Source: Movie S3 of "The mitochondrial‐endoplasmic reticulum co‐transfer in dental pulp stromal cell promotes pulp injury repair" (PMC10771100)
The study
The authors co-culture healthy dental pulp stromal cells (DPSCs, donors) with DPSCs injured by the bacterial product LPS (recipients), and ask whether mitochondria pass between them and whether contact between mitochondria and the endoplasmic reticulum (ER) matters for this.

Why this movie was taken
To follow two organelles of a healthy donor cell together, live, in co-culture with LPS-treated cells. Donor mitochondria carry mito-mRFP (red); donor ER is labelled with a marker listed as ER-RFP and shown in blue; recipient cells are stained with CFSE-GFP (green). No green is evident in the first and last frames supplied, so which cell or cell border is in view is unsure. Single panel, live confocal imaging. The methods give a 15 s interval for live imaging, but no clock or scale bar is visible in those frames; the file repeats frames (about 15 distinct of 300). Human or rat origin of these cells and the LPS dose are not stated for this movie.

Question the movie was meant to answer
How do the labelled mitochondria and ER behave over time, in position and relative to each other?

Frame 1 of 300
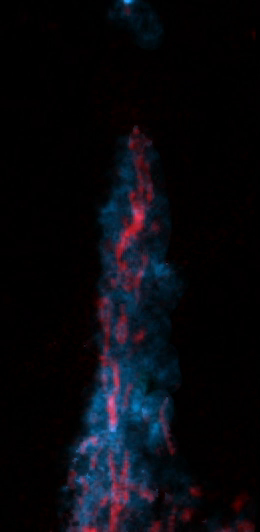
A healthy dental pulp stromal cell extends a tapering process in which two organelles share the cytoplasm: mitochondria, marked by mito-mRFP, and the endoplasmic reticulum, marked by the ER label. In stromal cells generally, kinesin and dynein carry mitochondria along microtubules through Miro–TRAK adaptors, while the ER spreads along the same tracks. Tethers hold the two membranes some 10–30 nm apart for calcium and lipid exchange, and ER tubules help mark sites of mitochondrial division. The experiment asks whether this partnership influences mitochondrial donation to LPS-injured neighbours, which in other cells can travel through tunnelling nanotubes.

At the start, the ER fills most of the process as a cloudy, uneven network, whereas mitochondria occupy narrower paths within it. Many are elongated and lie along the process, probably following microtubule bundles, and they reach almost to its tip; shorter pieces crowd the broader base. One flank holds ER but few mitochondria, so the two are not distributed identically. Their overlap shows proximity, but confocal resolution cannot establish membrane contact. Beyond the tip lies a separate ER-labelled patch, perhaps another donor cell or an out-of-focus continuation. No recipient is identifiable by CFSE, so this frame cannot show transfer.

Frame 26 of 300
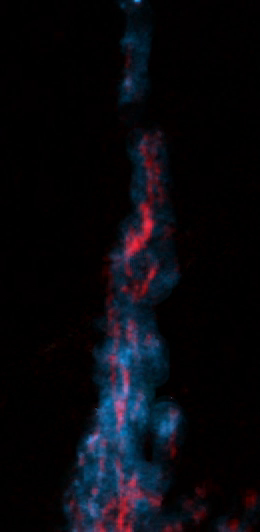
The process narrows and becomes lobed, and its ER and mitochondria are reorganised together. ER withdraws from much of the mitochondria-poor flank, leaving rounded bulges and a cleft beside one lobe that keeps both ER and a mitochondrion. Actomyosin contraction or membrane retraction could squeeze the cytoplasm this way, but a small focus shift could also produce much of it, since only a single real time step, nominally 15 s, separates these views.

The mitochondria are displaced less than the ER margin: the thick, kinked mitochondrial bundle keeps its shape and stays within ER-rich cytoplasm, perhaps held by microtubules.

Beyond the tip, the ER-labelled patch now extends as a slender strand almost to the process and contains faint mitochondria. This makes a continuation of the same process, thin or out of focus at the gap, more plausible, although a second donor remains possible. A few faint CFSE-like specks off one flank are too weak to identify a recipient, so no transfer is shown.

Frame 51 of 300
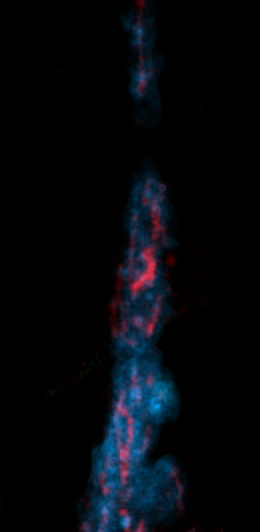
The process and its contents shift together toward the base, so mitochondria and ER travel as a unit rather than sorting apart. The kinked mitochondrial bundle, the axial strands and the flank lobes all move by a similar amount. Faint specks outside the cell move about as far, so stage drift or whole-culture movement explains this better than motor transport or retraction.

Against that shared motion, ER now fills most of the cleft beside the mitochondrion-bearing lobe, which joins broadly to the process, while the neighbouring bulge becomes ER-rich. Cytoplasm may be flowing into these bulges, or the focal plane may have changed. The kinked bundle bends into a tighter hook, and one mitochondrial strand still runs along a margin with little ER, so pairing is not uniform.

The gap to the distal strand widens, weakening the earlier case for a continuation, although its mitochondria remain aligned with the process. The outside specks line up as a thin CFSE-like strand slanting toward one flank, perhaps a recipient process approaching the donor. CFSE-like signal within the bulge, by contrast, is not displaced with the organelles toward the base, so it is probably not part of this cytoplasm.

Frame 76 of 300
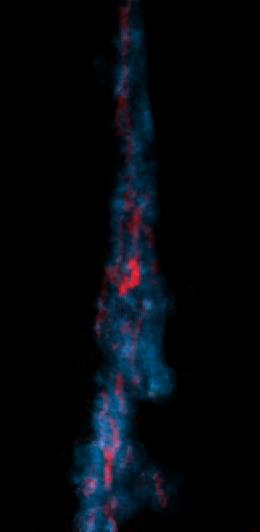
The process now reads as one continuous extension: ER and a mitochondrial strand run through the former gap into the distal segment. This corrects the suggestion that the widening gap weakened continuity; two closely apposed donor cells are not fully excluded. Because both organelles appear along the whole gap within one real time step, nominally 15 s, a thin or arched stretch returning to focus is likelier than rapid transport, although reopening of a constriction could contribute.

Organelles also shift sideways together, again suggesting drift. Relative to that motion, the kinked mitochondrial bundle becomes a more compact hook, while the forked axial strands persist, probably held along microtubules. The ER-rich bulge now overhangs a deeper notch, with its bright ER focus lost. In the neighbouring lobe, ER signal fades around a mitochondrion that stays visible, so the two do not redistribute equally. A tiny pale spot on the bulge cannot identify a CFSE recipient, the thin outside strand is no longer detectable, and no transfer is shown.

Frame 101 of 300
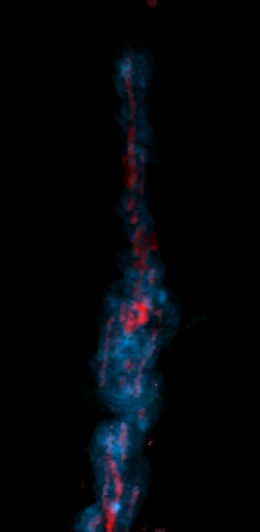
The process now looks like it is blebbing. Smooth, rounded domes line both flanks, giving it a scalloped outline, and the overhanging bulge and notch give way to rounded lobes and a constriction on the opposite side. In other cells, blebs inflate under cortical actomyosin pressure over roughly 10–30 s (PMC4632591), which fits one nominal step. I now favour blebbing over focus change alone for the earlier bulges. Stress, including LPS-cell signals or phototoxicity, could be responsible, but neither is tested here.

Dim ER signal fills the domes, while most mitochondria stay in the core as forked or parallel strands, probably held by the cytoskeleton. The hooked bundle becomes a broader clump.

Movement toward the base brings a rounded tip into view, with one mitochondrial strand running nearly to it. Mitochondria near, above and below the hook all shift by almost the same amount, so they move as a block.

Faint CFSE-like segments now lie on both flanks along one oblique line, as expected of a thin recipient process crossing the donor just basal to the clump. Since this line was last clear, two steps ago, it has moved less than the clump, so drift explains only part of the donor's shift and some retraction is plausible. The segments contain no visible mitochondria, so transfer remains unshown.

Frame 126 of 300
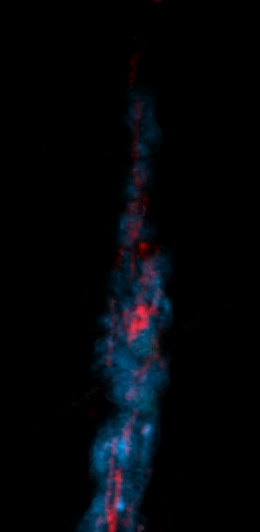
The domes along the process change again: the largest are lost or reduced and smaller lobes crowd the mid-process, while the flank beyond the neck fills out. In other cells, cortical rupture or detachment inflates blebs and actomyosin rebuilding retracts them over 1–2 min (PMC4632591). Loss of whole domes within one nominal 15 s step is faster than that, so bleb turnover remains plausible but a shift of focus or a longer real interval probably contributes.

The two organelles part at the tip. ER signal recedes while a faint mitochondrial fragment stays beyond its edge, and the clump and basal ER spot barely move, so drift alone cannot explain it. ER retraction or a tip leaving focus could. A compact mitochondrion also sits in an ER-poor notch, perhaps rounded or seen end-on.

Elsewhere they come together: a short mitochondrion that lay tipward of an ER-rich patch now lies beside it, if it is the same one. A mitochondrial strand also spans the neck.

The aligned CFSE-like segments remain on both flanks at the same slope and place, strengthening the idea of a thin recipient process crossing the donor near the clump. No mitochondria are seen in them, so transfer remains unshown.

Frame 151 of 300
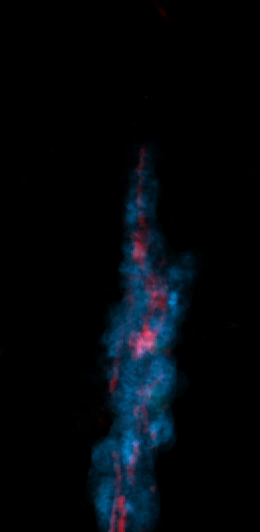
The process now shortens at its tip, drawing mitochondria and ER back together. The clump, basal strands and faint material outside the cell share a modest shift toward the base, probably drift, but the tip moves well beyond this. The strand near it becomes shorter, with mitochondria bunched below it, as expected if the process retracts and compresses its contents. Actomyosin contraction or lost adhesion could drive this, though a tip lifting out of focus is possible.

The mitochondrion beyond the ER at the last time point is no longer separate; the strand and ER now end almost together, so that parting was brief. ER also fills the notch around mitochondria and swells into a new flank lobe, while another dome forms nearer the base, so blebbing probably continues. Overlap rises at the clump, where ER signal goes from about the process average to well above it, yet one flank mitochondrion remains at an ER-poor margin.

The aligned CFSE-like segments are much fainter but keep their slope and shift baseward with the clump. That fits a crossing recipient process dimmed by focus or display, drifting with the donor. No mitochondria are visible in them, so transfer remains unshown.

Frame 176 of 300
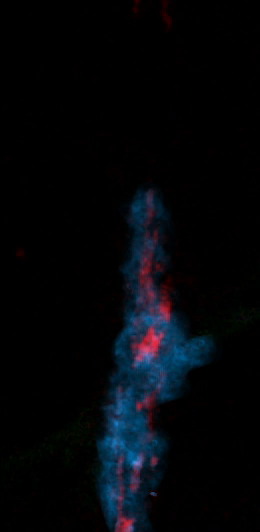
The process keeps retracting. The mitochondrial clump stays almost in place while the tip draws markedly closer to it, shortening this stretch by nearly a fifth, and turns blunt, so drift cannot explain the change. Mitochondria between tip and clump gather into thicker columns without loss of total mitochondrial signal there, consistent with compression along the axis, and ER still reaches the tip around them.

A CFSE-labelled process is now plain: one straight, continuous-looking band reaches both flanks and lines up across the donor just basal to the clump, at the slope and place of the earlier faint segments. A brighter display in this view helps reveal it. This makes a recipient process crossing the donor the best reading, though whether it passes over, under or against the donor membrane is unresolved.

A blunt, ER-filled lobe without visible mitochondria projects from the flank beside the clump, along the line of that band and next to it. It may be another bleb, or a protrusion following or adhering to the recipient; ER probably enters with the cytoplasm while the cytoskeleton holds mitochondria in the core. ER overlap at the clump falls again, and mitochondria line an ER-poor notch below the lobe.

No mitochondria are visible in the band outside the donor. Far beyond the tip, mitochondrial strands without detectable ER could belong to another donor cell or to this process out of focus. Neither shows transfer.

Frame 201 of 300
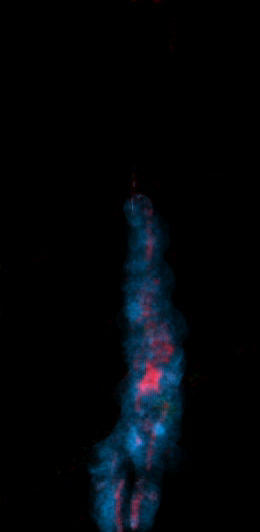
The process recovers length while its lobes are remodelled. Tip and clump move apart again, by about a fifth, mostly because the clump shifts toward the base while the tip stays nearly in place. The crossing CFSE-like segments shift baseward too, by about two-thirds as much as the clump, so most of the clump's movement is drift shared with a second cell. A tip that holds its place against that drift has probably re-extended; relaxed actomyosin tension could explain it, as could a change in focus.

The large ER-filled flank lobe is gone, and smaller, faintly ER-labelled domes line both sides. Resorption in one nominal 15 s step would be fast for a bleb of that size, so the lobe may also have left focus.

The mitochondrial columns above the clump loosen into a dimmer meshwork surrounded by ER, as expected if compression eases. ER brightens beside mitochondria below the clump, while an ER-poor cleft separates two mitochondria-bearing strands at the base.

A faint, thin mitochondrial signal projects beyond the ER-labelled tip, perhaps in a fine protrusion. The outside CFSE-like segments are now only faint traces along the same slope. A compact CFSE-like patch lies within the donor outline near their line, but similar signal sat at almost this place in the field while the organelles drifted past it, so it is unlikely to be recipient cytoplasm. Transfer is still unshown.

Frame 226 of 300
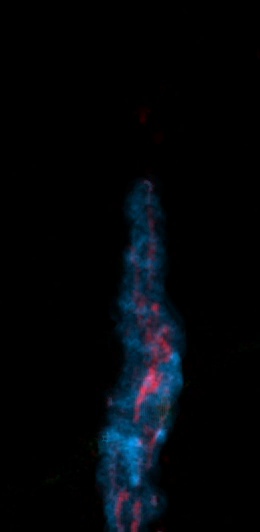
The process extends again, and its mitochondria line up as it does. The tip advances while the mitochondrial clump and the faint crossing CFSE-like segments stay almost in place, so drift cannot explain this lengthening, which supports the re-extension suspected last time. The distal part becomes slimmer and less scalloped, with two roughly parallel mitochondrial strands inside. The clump draws out into a tapered tail toward the base. Easing compression along microtubules would fit both changes better than fresh motor transport, though refocusing could contribute.

ER fills most of the basal cleft, and its brightest patch lengthens beside a mitochondrial strand. At the clump, ER overlap barely changes, and a mitochondrial fragment sits at an ER-poor flank margin, so pairing remains local. A broad, faint dome beside the mid-process suggests blebbing has not stopped.

The thin mitochondrial projection beyond the tip is no longer visible; isolated spots lie farther out. The outside CFSE-like segments are clearer on both flanks and keep the slope seen before, which favours a recipient process crossing the donor just basal to the clump. The CFSE-like patch inside the donor outline persists, but it has not followed the cell's drift, so it adds no support. Overlap with mitochondrial signal here does not demonstrate transfer.

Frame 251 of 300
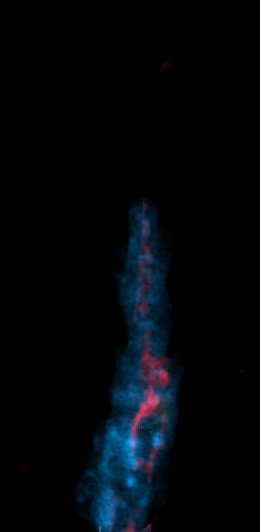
The mitochondria realign along the process without further lengthening. Tip and clump shift toward the base by equal amounts, so extension has paused, although the flank strand and its ER spot move less, so drift alone does not explain everything. The two distal mitochondrial strands give way to one beaded axial row, perhaps as mitochondria gather on a central microtubule bundle or as one strand leaves focus.

The clump's tail lengthens across the former gap toward the base and nearly meets the flank strand around an ER-poor pocket. Motor-driven stretching, end-to-end fusion or refocusing could produce this; continuity of the membranes is not resolved. The tail's basal part now overlaps the bright ER edge while its upper part overlaps less, so proximity varies even along one mitochondrial strand. ER also spreads into a faint lobe at the base, consistent with continued blebbing.

The outside CFSE-like segments are barely detectable, so the crossing recipient process cannot be followed here; focus or display could hide it. The patch within the donor outline keeps its strength and place while the organelles shift and the segments fade, a further sign that it is not part of that process. Transfer remains unshown.

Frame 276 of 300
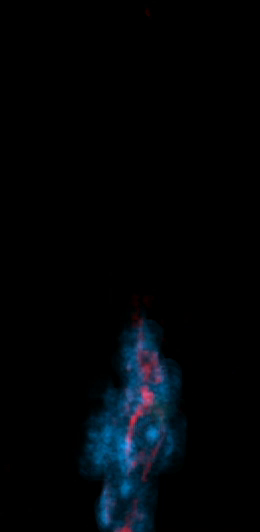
The process abruptly loses most of its visible distal part, either by rapid retraction or by leaving focus. The mitochondrial clump barely moves while the visible stretch from clump to ER-labelled tip shrinks by more than half, so drift cannot explain the loss. In the earlier retraction, mitochondrial signal between tip and clump was kept and became denser. Here both mitochondrial and ER signals in that stretch fall by about half, and ER signal around and below the clump does not rise, so the missing contents have not visibly been squeezed toward the base. A distal segment lifting out of focus is therefore the likelier reading, although actomyosin-driven retraction may add to it.

Faint mitochondrial fragments persist beyond the detectable ER edge. They may mark the remains of that segment, with its ER too dim to see, and do not demonstrate release or transfer.

Nearer the base, rounded ER-filled lobes line both flanks, and the clump's tail and the flank strand still frame the ER-poor pocket, which holds a compact ER patch. The large basal lobe is rich in ER but nearly free of mitochondria, consistent with ER following cytoplasm while mitochondria stay on the cytoskeletal core. No CFSE-labelled process is detectable beside the donor, so the recipient can no longer be placed.

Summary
A healthy donor process keeps mitochondria and ER together in a shared cytoplasm while its shape changes. The movie holds 12 distinct time points; if the stated 15 s interval applies, it covers about 2.75 min.

At frame 1 (0 min), elongated mitochondria lie along the process, probably on microtubules, within a broader ER network. By frame 76 (0.75 min), both organelles run through a former gap into a distal segment, probably because it returned to focus. From frame 101 (1 min), rounded domes appear and disappear along the flanks, resembling blebs, although some vanish faster than the 1–2 min bleb retraction known in other cells (PMC4632591), so focus or the true interval may contribute.

The ER-labelled tip draws toward the mitochondrial clump at frames 126–176 (1.25–1.75 min), with mitochondria bunching, then moves away again with mitochondrial alignment at frames 201–226 (2–2.25 min). At frame 276 (2.75 min), most of the visible distal part is lost, probably largely by defocus. The bright mitochondrial bundle changes from kinked to hooked, clumped and finally tailed. Its baseward shift is mostly drift, because a CFSE-like process crossing the donor moves nearly as far over frames 26–226.

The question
The movie answers this partly. Mitochondria and ER share most of the process and move together during drift and apparent shortening (frames 51, 151 and 176), but their coupling is loose. Their intensities correlate only weakly within the process (0.17–0.34), usually above a displaced control but not at frames 126 and 176. ER spreads into bulges with few mitochondria (frames 176 and 276), and mitochondria can lie at ER-poor margins or beyond the detectable ER (frames 126, 201 and 276). Overlap at the clump rises at 151, falls at 176, then is partly restored from 201.

Confocal overlap cannot establish membrane contact, and focus changes and sparse sampling limit motion claims. A thin CFSE-like process, plainest at frame 176, appears to cross the donor just basal to the clump, but no donor mitochondria are visible in it outside the donor. A separate CFSE-like patch inside the donor outline does not follow the cell's drift and is probably not cytoplasm. The movie shows no transfer, nor a role for ER contact in it.

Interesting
1. ER enters bleb-like lobes that largely exclude mitochondria (frames 151, 176 and 276). The outer margin, about 40% of the process area, holds 28–33% of ER signal but only 6–23% of mitochondrial signal. Cytoskeletal anchoring may hold mitochondria in the core while ER follows cytoplasm. I am fairly sure of the sorting, less of the cause. Membrane and actin labels in z-stacks, with blebbistatin or low-dose nocodazole, would test it; unstimulated co-cultures and lower light would separate LPS signals from phototoxicity.

2. An ER-filled lobe extends along the crossing recipient process at frame 176 and is gone one step later. It may be a contact-guided protrusion that ER enters before mitochondria, or a bleb that happens to lie there. Confidence in the crossing is moderate, in any contact low. Z-stacks with a donor membrane marker and brighter recipient label would decide.

3. Mitochondria bunch when the process shortens and align when it lengthens (frames 126–226), with mitochondrial signal near the tip conserved during shortening. Actomyosin tension may compress and release the organelle core. Confidence is low to moderate, because focus shifts remain possible. Fast volumetric imaging with a microtubule label and a ROCK inhibitor would test it.

